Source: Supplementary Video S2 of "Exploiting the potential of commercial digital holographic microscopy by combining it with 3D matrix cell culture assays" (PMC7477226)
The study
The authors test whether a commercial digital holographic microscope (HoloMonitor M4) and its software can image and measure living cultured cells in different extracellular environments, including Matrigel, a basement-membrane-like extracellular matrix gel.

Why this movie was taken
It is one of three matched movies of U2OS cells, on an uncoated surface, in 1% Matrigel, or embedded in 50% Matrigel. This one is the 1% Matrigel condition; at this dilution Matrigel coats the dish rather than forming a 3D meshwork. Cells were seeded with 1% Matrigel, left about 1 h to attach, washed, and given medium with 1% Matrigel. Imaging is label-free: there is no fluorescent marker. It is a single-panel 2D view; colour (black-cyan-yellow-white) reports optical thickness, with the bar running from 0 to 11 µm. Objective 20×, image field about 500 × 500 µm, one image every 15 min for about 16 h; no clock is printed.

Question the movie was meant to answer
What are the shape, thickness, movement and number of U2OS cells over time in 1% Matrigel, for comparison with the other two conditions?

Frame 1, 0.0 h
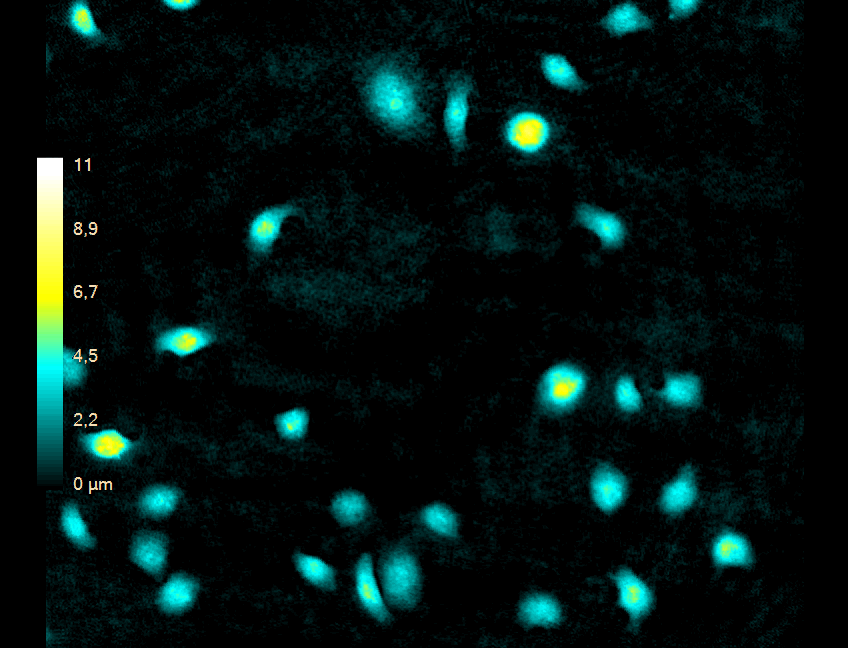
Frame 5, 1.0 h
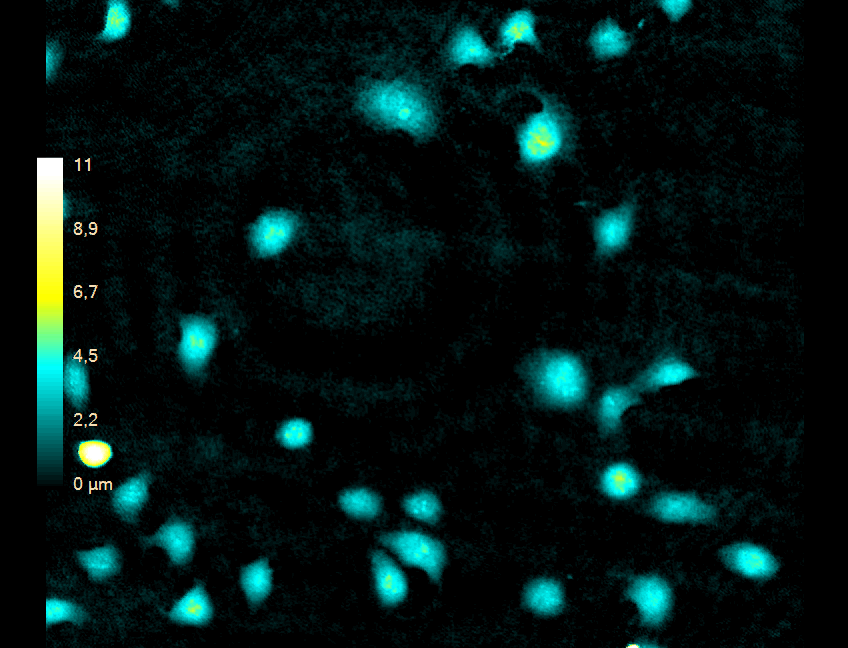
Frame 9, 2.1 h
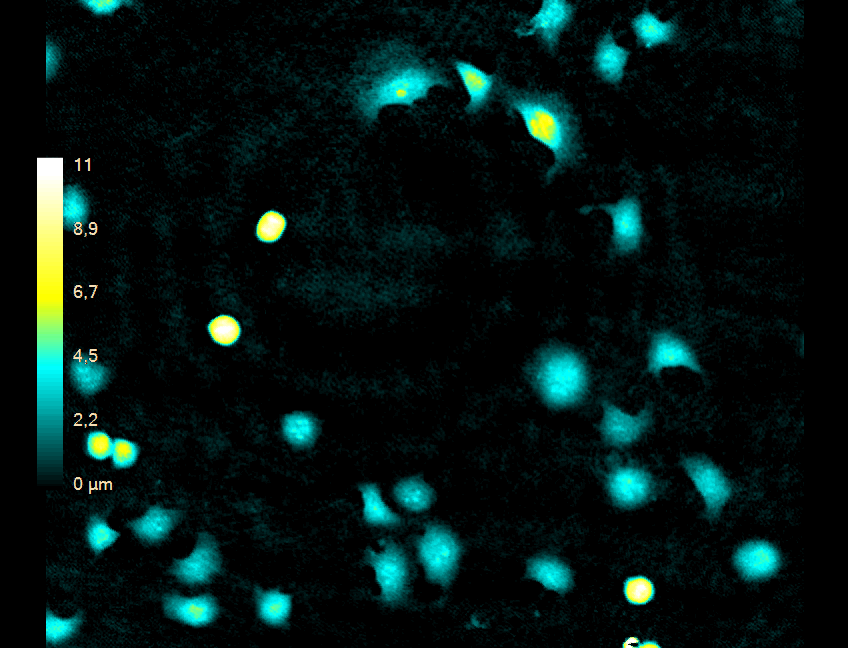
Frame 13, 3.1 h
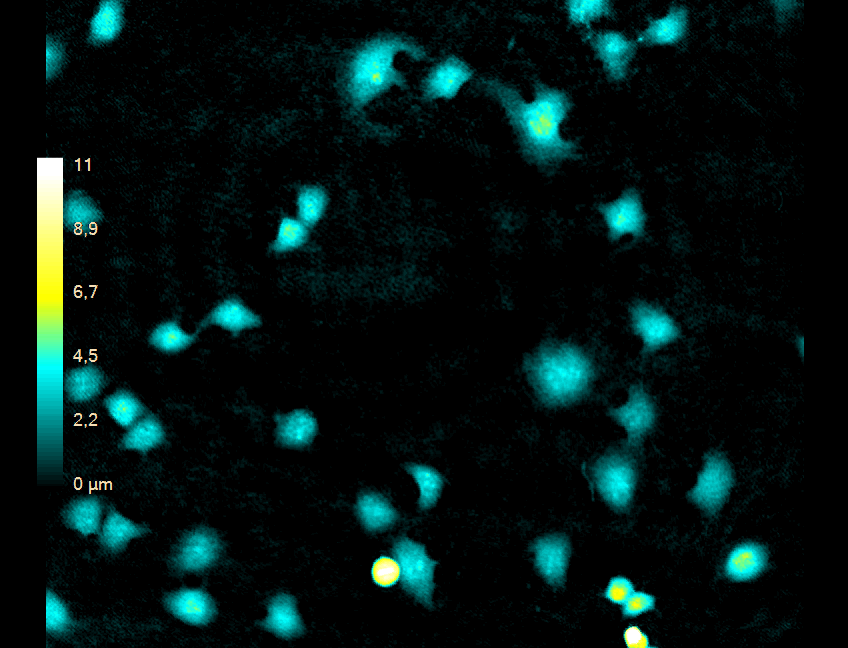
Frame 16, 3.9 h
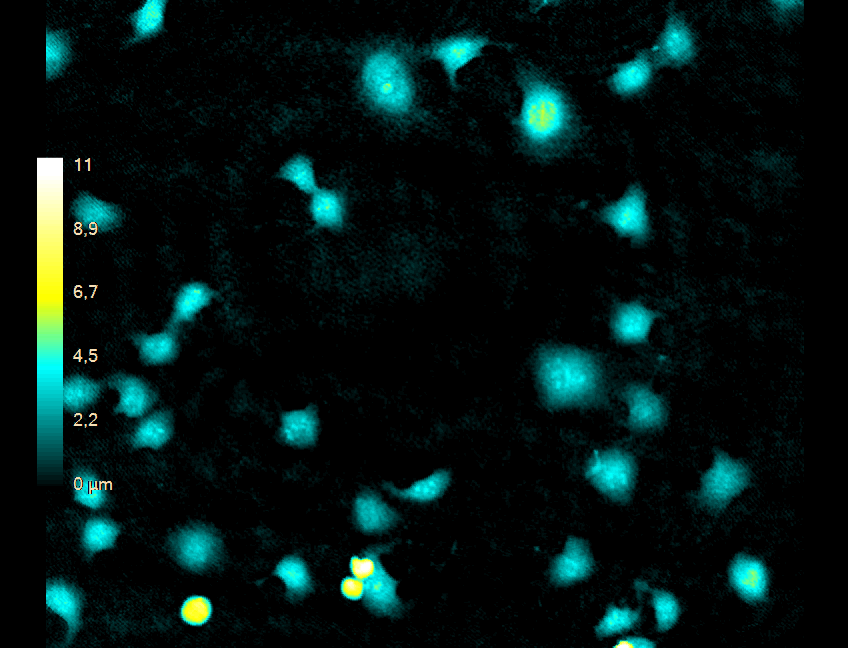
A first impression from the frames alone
The three largest cells at the start all fail ordinary division, each in a different way. Seen: the thick top cell divides three ways and its products never re-spread. The broad cell beside it becomes a large sphere at 12.6 h and is still undivided at 16.0 h. The cell right of centre contracts to an oval and never divides. Smaller cells around them divide into two and re-spread. Inference: large size at seeding may mark polyploid or extra-centrosome cells, so label-free optical volume could predict division failure hours ahead. With only three cells, chance or a size effect on rounding itself is possible.

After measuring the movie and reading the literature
Three biggest cells did not divide normally
In one movie of cancer cells none of the three bulkiest starting cells was seen to divide normally (one split in three and stayed rounded, one was still a single ball at the end, one shrank to an oval and never tried), but 6 of 9 bulky cells followed in two sister movies did divide in two and spread out, so large size does not by itself foretell failure.

None of the three bulkiest cells in this field was seen to divide normally, but the rule drawn from them fails in the sister movies: of nine large cells followed there, six divided into two bodies that re-spread and three did not. The decisive tests of cause, DNA content and centrosome staining, cannot be run on label-free movies.

The description of the three cells is accurate. Summed thickness ranks them first to third at the start (7021, 6116, 5823; next 5090; median 2322). The gap is slim, and the fourth cell divided normally. Later it is clear: about 7,800-9,800, against 2,870-5,836 for fifteen other cells about to divide. Two of the three became mitotic spheres, 2.5 and 1.8 times the ordinary volume.

The top cell rounds for about an hour, cleaves into three lobes at frame 31, blebs, and ends as two unequal round bodies that never flatten in eight hours. The broad cell rounds at frame 49 and is still one ball 3.4 hours later; its outcome is unknown. The oval cell contracts but never rounds, so "failed division" overstates it. Thus one of three is a completed abnormal division.

Among 22 other scored mitoses, 21 gave two re-spreading daughters. By founder, of 25 smaller starting cells 16 divided normally, one divided raggedly, one stayed undivided, and seven were lost by the tracker. The ragged one was the smallest tracked starting cell, which speaks against size as the cause.

In S1 the largest cell had a long, ragged mitosis yet produced two flattening bodies. In S3 the largest collapsed without rounding, while three other large cells divided and re-spread.

Some of these cells may be spontaneously polyploid, with abnormal mitosis more frequent but not inevitable; I put that near 50%, with coincidence near 30%. This is inference. The biology is known: tetraploid cells often divide multipolarly (PMC3208627), and multipolar segregation mostly yields non-viable daughters (PMC13267767). The source paper reports population volume, motility and proliferation, and in Fig. 1, Fig. 2, Figs S1-S2, and the text read, nothing on abnormal division.

What is left is a modest idea: optical volume hours before mitosis might shift the odds of abnormal division. It needs blind volume ranking across many fields, followed by DNA and centrosome staining.

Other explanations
(a) Coincidence of unrelated fates in one field, size irrelevant: about 30%. For: three cells chosen after their fates were seen; 6 of 9 large cells elsewhere divide and re-spread; the smallest founder failed too. Against: 16 of the 17 smaller founders seen to divide did so normally.
(b) Size or rounding geometry, not ploidy, slows mitosis: about 12%. For: the S1 giant was round about 2.25 h, then gave two re-spreading bodies. Against: does not explain three-lobed cleavage; ordinary-size cells also stayed round 2 to 2.5 h.
(c) Damage, fusion or dying at seeding: about 8%, likelier for the oval cell. For: the S3 giant collapsed without rounding. Against: all three spread or moved for 6 to 12 h first.
(d) Imaging artefact: core events not explained by it. The main movie has no repeated frames; saturation only underestimates spheres. One phase-unwrapping glitch at frame 40 affects another cell. The last frame of S1 is out of order (best match frame 23, r=0.975) and was not used.

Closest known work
Nearest opened: PMC13267767 (passages): over 150 HCT116 lineages after genome duplication; only about 20-30% of multipolar segregations gave viable daughters. Same: multi-way division followed by failing products. Differs: known ploidy, DNA marker, days of tracking.
PMC3208627 (opened at passages): cytochalasin-induced tetraploid cells mostly enter mitosis and often divide multipolarly (binucleated HeLa 90%); some arrest in interphase. Differs: induced tetraploidy, fluorescent DNA, size not used as predictor.
Abstract only, not opened: PMC6721694 (heat-induced polyploid multipolar division), PMC7877541 (cell size, spindle and checkpoint timing), PMC2289843 and PMC13325660 (spontaneous multipolar mitosis).
Left as new: only the untested idea that interphase holographic optical volume forecasts abnormal division; no such paper came up in title/abstract searches.

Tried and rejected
First volume-tracking script gave no output, rerun as a check. Bright-object tracking merged touching cells, so fates were scored by eye. Automatic founder tracking lost 7 of 25 smaller founders and can swap to a neighbour, so the share of small cells that never divide stays uncertain (at least 1 of 25). Inscribed-diameter readings in a check sometimes caught the neighbour (for example 419,87) and were not used. Conversion to µm³ not attempted because the pixel scale is uncertain. Volumes between conditions are not normalised.

